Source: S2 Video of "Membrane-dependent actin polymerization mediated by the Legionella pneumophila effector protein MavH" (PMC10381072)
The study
The authors examine how MavH, a bacterial protein delivered into host cells and previously reported to bind the lipid PI(3)P, affects actin and membranes, using transfected and infected cells, yeast and purified components.

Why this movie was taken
It is the control without PI(3)P for a matching movie with PI(3)P-containing liposomes. No cells are present. DiD-labelled liposomes (50 µM lipid, no PI(3)P) were allowed to attach to the glass of a flow chamber for 5 min and imaged by TIRF microscopy. Imaging starts at -100 s; a mixture of 1.5 µM actin (20% Alexa Fluor 488-labelled) and 250 nM MavH is flowed in at 0 s without pausing imaging. Three panels show the same field: merge (left), actin (middle, cyan) and liposomes, labelled LS (right, yellow). The printed clock runs from -100 s to 1280 s, about 10 s per frame. Scale bar 5 µm.

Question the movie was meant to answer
What do actin and the liposomes do over time after actin and MavH are added when the membranes lack PI(3)P, and how are the two arranged relative to each other?

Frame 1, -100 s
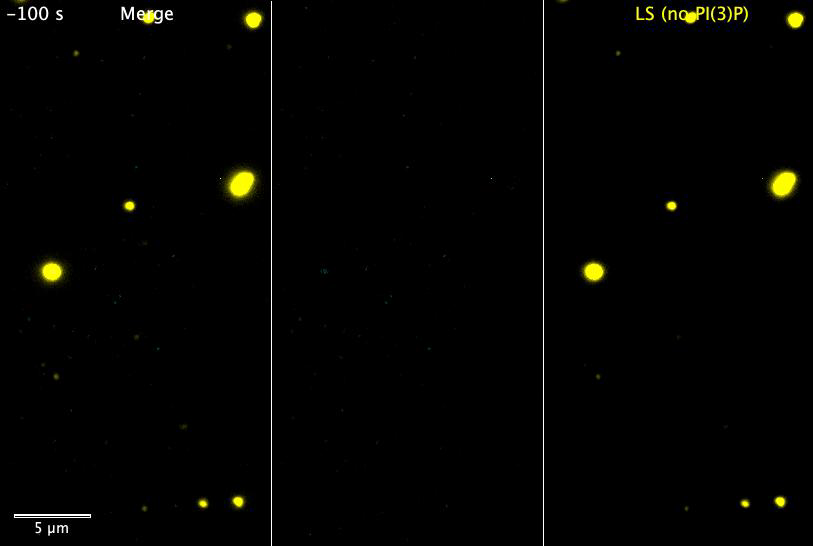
This is a reconstituted system with three parts: lipid vesicles, actin, and the Legionella effector MavH. Actin monomers assemble into polar filaments, but spontaneous nucleation is slow because the first dimers and trimers are unstable. At 1.5 µM, above the usual critical concentration, filaments can grow once nuclei exist, so a protein that nucleates, sequesters or caps actin would change how much assembles, and a membrane-bound one would also change where. MavH has been reported to bind PI(3)P, a lipid that marks early endosomes in host cells. These vesicles lack it, so the experiment probes what MavH and actin do without that membrane anchor, and whether any actin still gathers on lipid.

At 100 s before addition, only the membranes are in place. DiD marks scattered, separate liposomes on the glass, from faint specks near the resolution limit to bodies over 1 µm across, though glare from the brightest probably exaggerates their size. Most are round, as expected for closed vesicles; the elongated one may be two touching vesicles or a deformed one. The actin channel is almost empty, with only dim specks and no coat on the liposomes. Because no actin has been added, this is the baseline for judging later signal.

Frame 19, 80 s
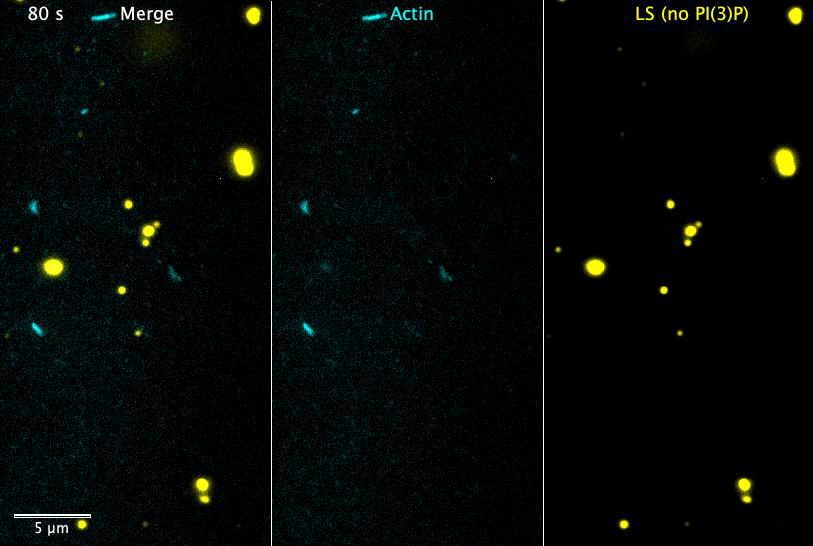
Actin is now assembling in solution, with little of it on the membranes. Its channel shows a diffuse haze from about 0 s, consistent with labelled monomers arriving, and by 50 s separate rods and patches appear, the clearest about 1 to 1.5 µm long at 80 s. That length fits barbed-end elongation at 1.5 µM, known from other work to be tens of nanometres per second, after early nucleation or from seeds in the mix. Each rod could be one filament or a small bundle. They change position or angle, and some look blurred, so they are probably loosely held near the glass.

The rods lie apart from the liposomes, none of which gains a clear actin coat. A faint actin-channel spot at the large left liposome predates addition, which points to bleed-through, but it brightens severalfold as actin arrives, so some weakly held actin is also possible. A fainter patch also appears beside one small liposome by about 60 s. Without PI(3)P, MavH evidently neither blocks all assembly nor directs it generally to lipid so far.

Liposomes began arriving and shifting before 0 s, so settling or flow explains this better than MavH. The elongated body now looks two-lobed, favouring touching vesicles.

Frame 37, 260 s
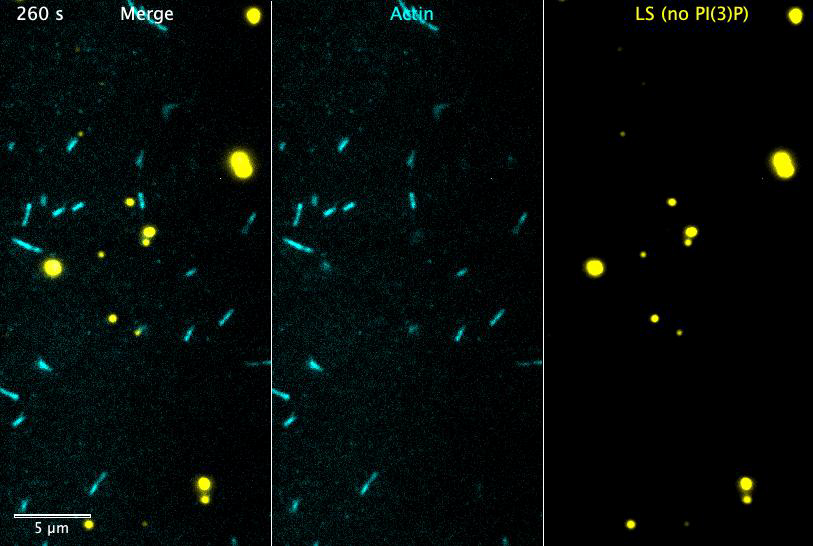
Actin filaments are accumulating near the glass, but they stay short and still ignore most of the membranes. A handful of rods at 80 s becomes about twenty by 260 s, with most of the rise after 170 s. Many appear already about 1 µm long, so they were probably nucleated in solution and then settled into the thin TIRF layer. Several pivot or drift, which fits loose tethering.

Most rods are only about 1 to 2 µm long. One that stays near the left edge lengthens from roughly 0.9 to 1.4 µm over 150 s, just a few nanometres per second. This weakens my earlier comparison with free barbed-end growth, which should be about tenfold faster. MavH could be slowing elongation by binding monomers or ends, but without an actin-only control this is a guess.

An actin structure overlaps the large left liposome at 170 to 200 s, then leaves without building a coat. One small liposome is an exception: the faint actin patch beside it brightens about fourfold between 100 and 260 s without becoming a shell or a visible rod. Weak local binding is therefore possible there, although a filament stub or debris caught next to the vesicle would look the same.

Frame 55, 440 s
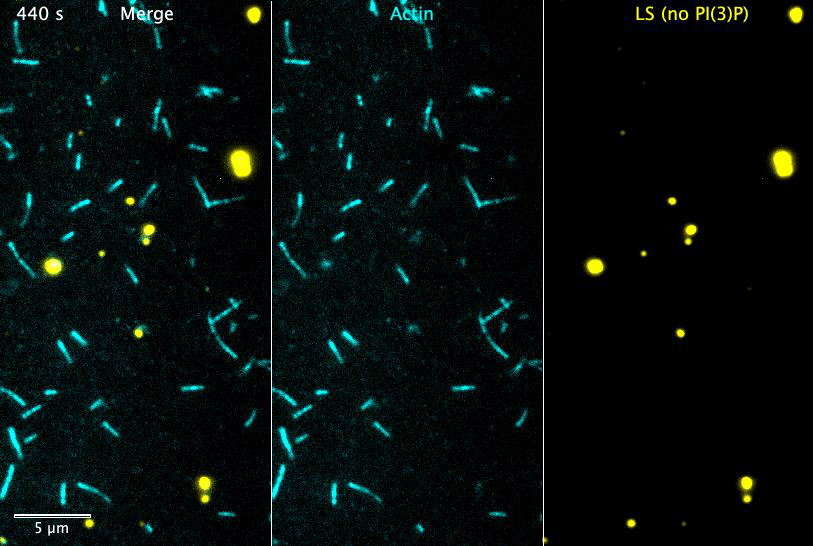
Actin is still assembling and collecting at the glass, while the membranes remain largely bystanders. Filaments roughly double, from about twenty to over forty. New ones appear away from liposomes and often already micrometre-long, which again fits nucleation in solution followed by capture at the surface.

The longest now reach about 3 µm and some curve, so "stay short" no longer covers them all. One on the right lengthens from about 2.5 to 3 µm between 290 and 440 s, again only a few nanometres per second. Its curving may mean it is held at a few points. Some filaments meet at angles, including a new V at 440 s. No branching factor was listed in the mix, so chance contact or MavH cross-linking is likelier than branching, though untested.

One liposome wanders, touches actin near 320 s without retaining a coat, and by 410 s has joined the small vesicle beside the faint actin patch. Docking and fusion cannot be distinguished. A rod at the central pair around 350 s also leaves, so contacts look transient, apart from weak local haze.

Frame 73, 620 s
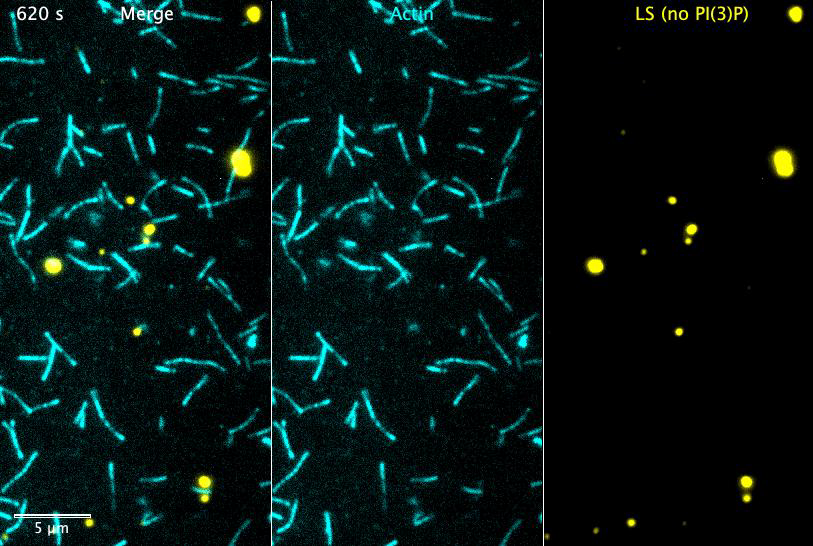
Actin assembly continues, and the filaments now increasingly join one another rather than coat the membranes. Their number rises from over forty to roughly seventy or more, and the longest reach about 4 µm. Near the lower left, a lone rod at 530 s gains neighbours and becomes a three-armed cluster by 620 s. Its arms appear as preformed segments that rearrange, which favours capture or cross-linking over branch growth. MavH could be the linker, but crowding near the glass could also produce such contacts.

A compact actin clump near the right edge persists from about 500 s, while another, on a filament at 590 s, is gone by 620 s. Neither has matching DiD signal, so dense actin can gather without detectable lipid.

One contact corrects my view that all are transient: a short rod stays across the lower liposome pair from 470 s onward. It may be trapped between the vesicles, and no surrounding coat develops. The faint patch beside the small liposome also remains without spreading.

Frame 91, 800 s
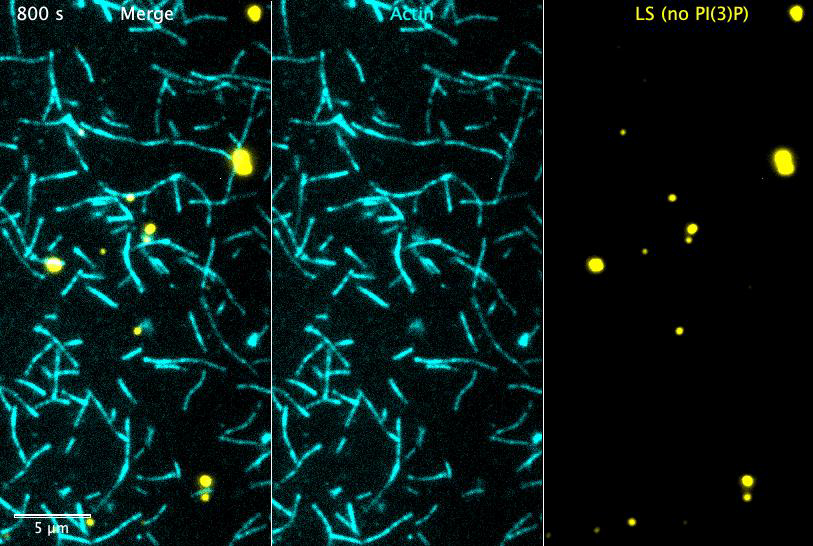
Actin is moving from scattered filaments to a loose, connected meshwork, largely by joining existing pieces. The most striking chain runs about 10 µm from an upper-left junction to the two-lobed liposome. It becomes continuous over roughly the last 90 s, too fast for the few nanometres per second of elongation seen earlier, or even for typical barbed-end growth at this actin concentration. End-to-end annealing or overlap of captured filaments is likelier, and the chain's uneven brightness fits that.

The junctions are dynamic: the lower-left three-armed cluster came apart by 650 to 680 s, so it was a weak link. Its rods later regrouped and connected to the chain below. MavH could cross-link them, but crowding remains possible. A compact actin clump without DiD rests on a filament from 660 to 700 s, then apparently hops between filaments until 740 s and is gone by 750 s, so preformed aggregates can bind the mesh briefly.

Membrane contacts are now longer-lived: actin overlaps the left large liposome and the smaller vesicle of the central pair from about 650 s. A small liposome also arrives from solution and by 790 s sits at the upper-left junction, where a very faint one already lay. That junction was built first, so the mesh meets or traps vesicles here rather than growing from them as a coat.

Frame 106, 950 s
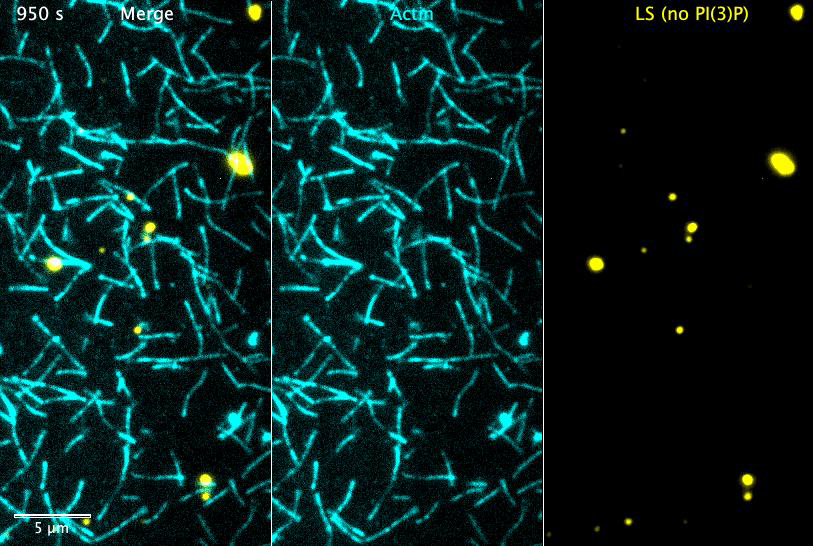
Actin keeps accumulating, and its filaments increasingly lie side by side as well as end to end. Right of the central vesicle pair, several filaments gather from about 880 s into a roughly parallel strand, while others crowd together at the lower left. This fits weak bundling, perhaps by MavH, though crowding near the glass could also align them. Many still arrive as micrometre-long pieces, so assembly in solution followed by capture remains the likeliest supply.

At the lower right a few filaments meet in a small star by about 890 s. At 950 s a bright, compact actin clump lies on this star, though it was absent 10 s earlier. It has no detectable DiD, so it is probably a preformed aggregate caught by the filaments, not actin growing from a liposome.

Contacts with the largest vesicles grow: filaments fan out from the left one, and others lie along the two-lobed body, which turns by about 30° within 10 s, between 870 and 880 s, while filaments stay attached at its sides. They might be pulling it, but flow or loose attachment could also turn it. Most smaller liposomes stay put and uncoated, so these contacts still look like mesh meeting obstacles rather than selective recruitment.

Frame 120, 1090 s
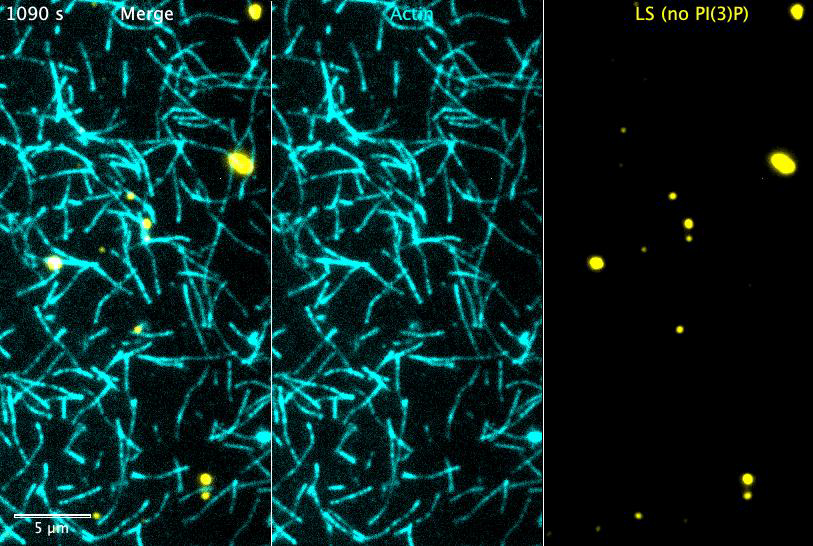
Actin is consolidating into a denser, better-connected network, but its links still turn over. Above and left of centre, filaments crowd into thicker, brighter junctions from about 1000 s. A long, thin connection beside the two-lobed liposome reaches the strand right of the central vesicle pair by about 1040 s. That strand meanwhile loosens and regroups into separate, nearly parallel rods, so its side-by-side contacts are weak, whether MavH or crowding makes them.

The bright clump leaves the lower-right star by 970 s, but the star's crossing filaments remain. A compact spot at the nearby right edge roughly doubles in the same 10 s, so the clump probably detached and was recaptured there. Another compact clump farther up that edge gains projecting filaments by 1080 s, without detectable DiD; capture of existing filaments is likelier than growth from a membrane.

The left large liposome keeps its attached fan. The upper vesicle of the central pair steps about 0.3 µm away from its partner by 990 s, just as a rod end reaches the gap between them, and dense actin gathers beside it only from about 1080 s. The rod may have wedged the two apart, but the later mesh cannot have started the move. Most other vesicles remain uncoated, so the network still shows no general preference for membranes lacking PI(3)P.

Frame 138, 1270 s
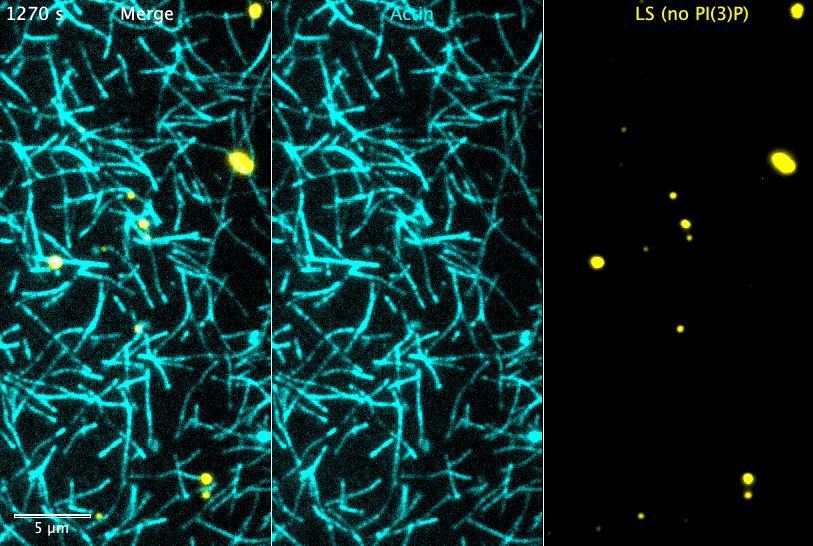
Actin is still adding to the network, largely by capturing assembled filaments, and it continues to rearrange without coating most membranes. Below the central small liposome, a thick rod roughly 4 to 5 µm long appears almost complete between 1150 and 1180 s and then stays. This fits landing of a preformed filament or bundle, since the few nanometres per second measured earlier could not build it. The parallel rods right of the central pair regroup into crossing, Y-shaped contacts, and a new star-like cluster forms at the lower left by 1240 s, again without detectable DiD. MavH could stabilise such links, but that remains untested.

Contacts with some vesicles tighten. The left liposome's fan draws into a thicker strand, and the upper central vesicle shifts as filaments form a cage-like tangle beside it, probably through mechanical contact. A filament ends at the upper vesicle of the lower pair from about 1180 s. Because dense actin also gathers away from lipid, these contacts still look incidental: membranes without PI(3)P do not focus actin assembly here.

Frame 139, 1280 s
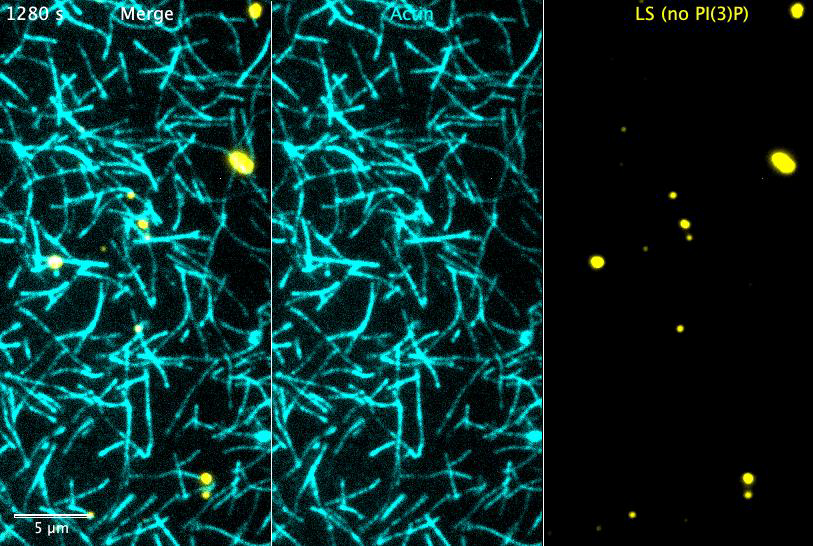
In these last 10 s actin remains a dynamic mesh, with filaments swivelling and changing partners rather than visibly assembling much more. Below the central small liposome, the long rod's previously blurred lower end meets a short rod, making a sharp hook. Growth at a few nanometres per second would add only tens of nanometres, so movement of existing filaments into contact is likelier. The lower-left star closes into a narrower, forked bundle, so its links probably allow pivoting. The compact right-edge clump now carries a curved filament, still without detectable DiD.

One small liposome near the bottom moves about 0.6 µm and ends up overlapping the tip of a short actin rod, while most stay put. It had shifted before, so it is probably loosely attached, and chance contact or weak capture by the rod would look alike. None gains a coat.

Overall, actin and MavH form filaments and a mesh without PI(3)P, while liposomes make mainly incidental contacts. Comparison with the PI(3)P movie can test whether that lipid redirects actin; establishing MavH's contribution to filament growth or clustering would need actin alone.

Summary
Purified actin assembles into filaments in the presence of MavH, while vesicles without PI(3)P mostly stay bystanders. Before addition (-100 s) only DiD-labelled liposomes are present. Diffuse actin signal appears from about 0 s and short rods by 50 to 80 s. About twenty filaments lie near the glass by 260 s, over forty by 440 s and roughly seventy by 620 s. Many appear already micrometre-long, so they probably nucleate in solution and are then caught at the surface. Once there, they lengthen by only about 3 nm per second.

From about 620 s filaments increasingly join. A chain about 10 µm long links up by 800 s, faster than that elongation allows, so annealing or overlap is likely. By 1090 s the mesh is dense, and until 1280 s its links form, pivot and break. Some vesicles become entangled, notably the left large one from about 650 s and the upper central one late on, but no actin shell forms.

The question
Over about 21 minutes, actin fills the surface with filaments and then a mesh, while most liposomes keep their shape and place apart from arrivals, small shifts and turning. The two are arranged largely independently: filaments appear away from lipid at 80 to 260 s, and at 800, 1090 and 1280 s they cross or touch some vesicles without coating them. The zone just outside the vesicles holds about as much actin as randomly placed zones (0.9 to 1.1 times), whereas in the matching PI(3)P movie it holds about 1.5 to 2.8 times as much, most liposomes carry actin early and the larger ones are drawn into spikes. The movie answers the descriptive question clearly for visible coats. It only partly excludes weak binding, because actin signal directly over the vesicles is modestly raised, which could be contact or bleed-through. The pair of movies supports PI(3)P redirecting actin; neither shows what MavH contributes.

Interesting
1. Slow elongation. Across 39 trackable filaments (50 to 590 s) the median is about 3 nm per second, over tenfold below the roughly 43 expected for free barbed ends at 1.5 µM, but close to the roughly 3 expected for pointed ends (from rate constants in PMC4375888). MavH might block barbed ends or sequester monomers; surface tethering or monomer depletion could also contribute. The slow growth is well supported, the cause is a guess. Test: measure both ends of single filaments with actin alone and across MavH doses.

2. Joining and clustering. Filaments link end to end, run side by side and form stars that last from tens of seconds to minutes. Compact clumps without detectable DiD land on filaments and leave again (660 to 740 s; 950 to 960 s). MavH could be a weak cross-linker, or crowding and aggregates could explain this. The joining is clear; MavH's role is a guess. Test: omit MavH, do low-speed sedimentation, and label MavH to see whether it sits at junctions.

3. Local actin at a few vesicles. A patch beside one small liposome appears by about 60 s, strengthens to about 500 s and stays to the end, and a fan stays on the left large one. Weak lipid affinity or trapping is possible; confidence is low, because vesicle surroundings overall show no clear excess. Test: use lipid-only bleed-through controls and many more vesicles.

